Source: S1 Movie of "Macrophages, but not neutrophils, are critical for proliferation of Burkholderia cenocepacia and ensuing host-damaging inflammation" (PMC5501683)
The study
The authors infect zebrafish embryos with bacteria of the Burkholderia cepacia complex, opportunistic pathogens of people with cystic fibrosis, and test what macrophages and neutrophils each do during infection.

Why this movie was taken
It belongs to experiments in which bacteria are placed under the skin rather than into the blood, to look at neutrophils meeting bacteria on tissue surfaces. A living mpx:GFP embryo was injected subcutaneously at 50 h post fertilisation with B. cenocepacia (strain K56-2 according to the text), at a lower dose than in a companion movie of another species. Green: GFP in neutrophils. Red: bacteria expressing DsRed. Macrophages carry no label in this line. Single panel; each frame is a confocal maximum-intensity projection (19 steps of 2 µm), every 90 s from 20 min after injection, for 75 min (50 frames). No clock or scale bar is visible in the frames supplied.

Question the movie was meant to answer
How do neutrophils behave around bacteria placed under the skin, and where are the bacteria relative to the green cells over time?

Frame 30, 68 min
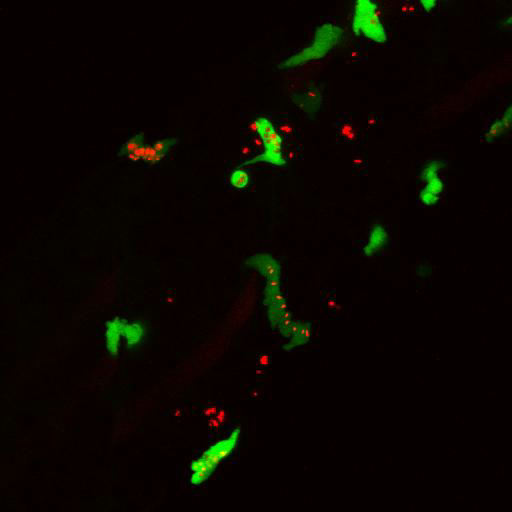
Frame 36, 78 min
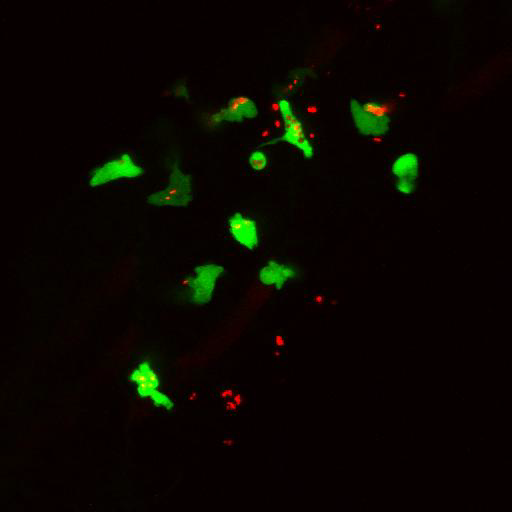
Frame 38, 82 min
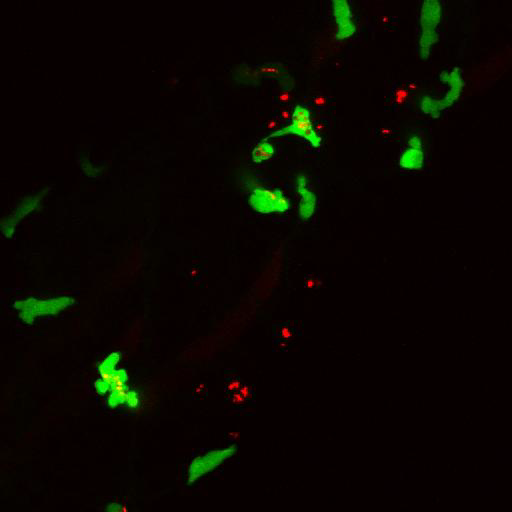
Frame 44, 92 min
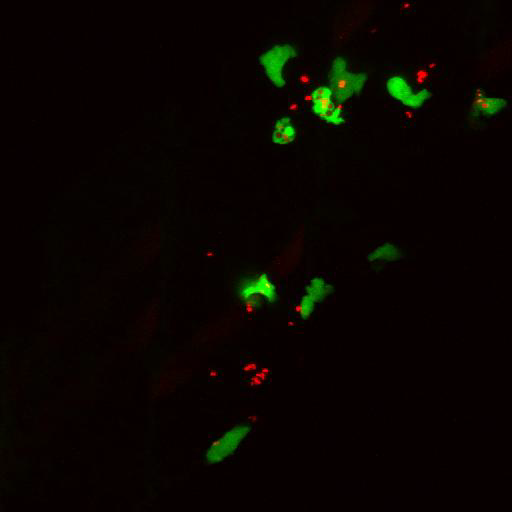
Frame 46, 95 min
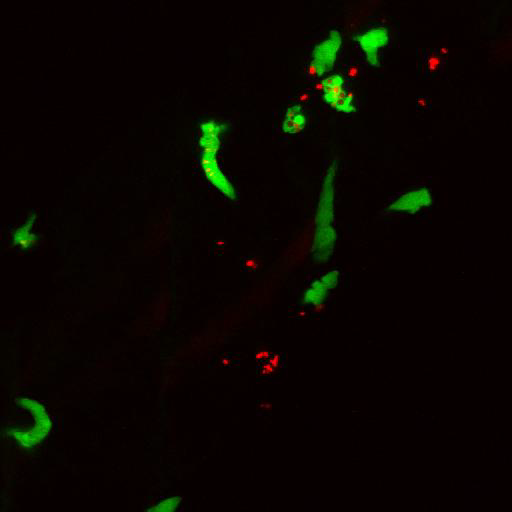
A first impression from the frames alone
Late vacuolation appears in both halves of the split cell over the same few minutes. Frames: the round body is a fairly smooth sphere until about 78 min. By 80-85 min it becomes irregular and holds large round GFP-poor spaces, and the main body becomes compact and holed over the same period. The tail thickens briefly at 80 min, and both parts remain vacuolated after it is lost. Inference: the similar timing suggests a shared clock set by time since uptake, a signal or material passing along the tail, or an outside trigger. Swelling phagosomes, bacterial damage or early death without membrane rupture could each produce it. Vacuolation in the smaller part would show that this does not need the whole cell.

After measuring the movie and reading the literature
Old vacuoles show as neutrophil fragment flattens
In one neutrophil stretched into two linked parts, vacuoles did not appear late in both: the larger part held bacteria-filled holes all along, while the small round part suddenly lost its round shape, spread and showed more holes shortly before the thread joining the two was lost.

Neutrophils that swallow bacteria often look perforated, because bacteria sit in vacuoles that exclude the cell's GFP. The question is whether the two parts of one stretched neutrophil became vacuolated together, late, as though on a shared clock. This is one cell in one movie, without z-stacks or markers for membrane, nucleus or death, so causes are inferred.

The two parts did not do so. Before it split, the cell already carried seven to nine dark spots in seven of seven measured frames (33-45 min), most with red. Afterwards the larger part kept five or six, mostly the size of free bacteria, with no step at 80 min. They may simply be easier to notice once that part shortens.

The smaller part does change. It was a neat sphere for over 20 min. Between frames 36 and 37 it lost that outline, its largest shape change to that point. Its area then rose by about two thirds by frame 41, and four or five holes could be resolved where one or two had been. Even here the start is earlier than stated: a GFP-poor band containing red is visible by 65-68 min.

In the same 90 seconds the larger part shortened and the tail thickened before fading by frames 40-42. It is tempting to say the tail emptied into the round part, because total green stayed level while one part gained what the other lost. A control removes that support: in 55 frame pairs of other neutrophils, projected green follows area almost one to one, and the round part did the same. Flattening, which brings stacked vacuoles into view, is the simpler reading. Against it, hole area roughly doubles and some late pockets hold little red, so swelling or folds may contribute.

Drift, focus and tissue stretch do not explain the step. The shared timing is one event, and the larger part jumped in shape at other times too, so a common signal is untested.

The paper's legend to this movie already says that bacteria remain visible in individual small vacuoles. Its companion movie shows packed round neutrophils bursting; I saw no two-part cell in 32 of its 85 frames. Figures 5, 6 and 7 and S5 and S6 show none either. Stretching and budding of zebrafish neutrophils is known from wounds. What remains is modest: one tethered, bacteria-carrying part that re-spreads and keeps its green instead of bursting.

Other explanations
(1) Vacuole swelling confined to the round part. For: hole area roughly doubles; GFP-poor band by f28-30; red-poor pockets. Against: deepest hole stays 5-7 px; shape change comes first. About 0.25, possibly alongside flattening.
(2) Shared clock or signal causing vacuolation in both parts (first reader). Against: no onset in the main body. About 0.03. A shared trigger for the simultaneous RESHAPING is untested; main-body shape also jumps at other times (0.58 at 32->33, 0.39 at 33->34), so one coincidence is weak.
(3) Early death without rupture. Against: green not lost through f47, no burst like S2 frame 36. No death dye. About 0.05.
(4) Uptake of the round part by an unlabelled macrophage, bright core in a dim lattice being pieces. Against: tail still continuous at f37-40. Macrophages are invisible here, so not excluded. About 0.05.
(5) Drift, focus, tissue stretch or codec. Against: checks. Under 0.03 for the round-part step; gaps between folds remain possible for red-poor pockets.

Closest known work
Nearest: PMC5501683 (source; passages read): same movie, same vacuoles with bacteria. Left as new: the description of one split cell whose round part re-spreads.
PMC8298094 (passages read): zebrafish mpx:GFP neutrophils round up without apoptosis, then stretch, bud and throw off cytoplasmic balloons that become PI positive and lose green. Same: stretching and separation of a round part in vivo. Differs: wound swarms; here the part keeps green and bacteria.
PMC13105093 (preprint, passages read): mouse neutrophils that lost DNA remain intact and phagocytose. Differs: arises by DNA loss; no tether; nucleus unknown here.
PMC5976802 (passages read): neutrophil death in zebrafish co-infection; no vacuolation in what was read.
PMC12444860 (keyword passages): PI3K pulses on zebrafish neutrophil phagosomes; no swelling or splitting in what was read.
PMC6746390 (abstract only): tether and phagosome transfer between neutrophil and macrophage, two cells. The Colucci-Guyon paper cited by the source was not found by search.

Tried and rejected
Late hole onset in the main body: rejected by counts from f9. Growth or arrival of bacteria in the round part: no rise in its red. Refill shown by green balance: I first read the level total and mirrored gain and loss (correlation -0.93) as transfer, but the control in a check shows projected green is an area measure, and with a level total the two parts must mirror each other; withdrawn as evidence. Focus, stage jump, tissue stretch: checks. Masks failed where neighbours touch (round f24, f48-49; main f20, f26-27, f41-42; total f35, f42) and were not used for conclusions. Main-body mismatch before f30 is unreliable for the same reason.

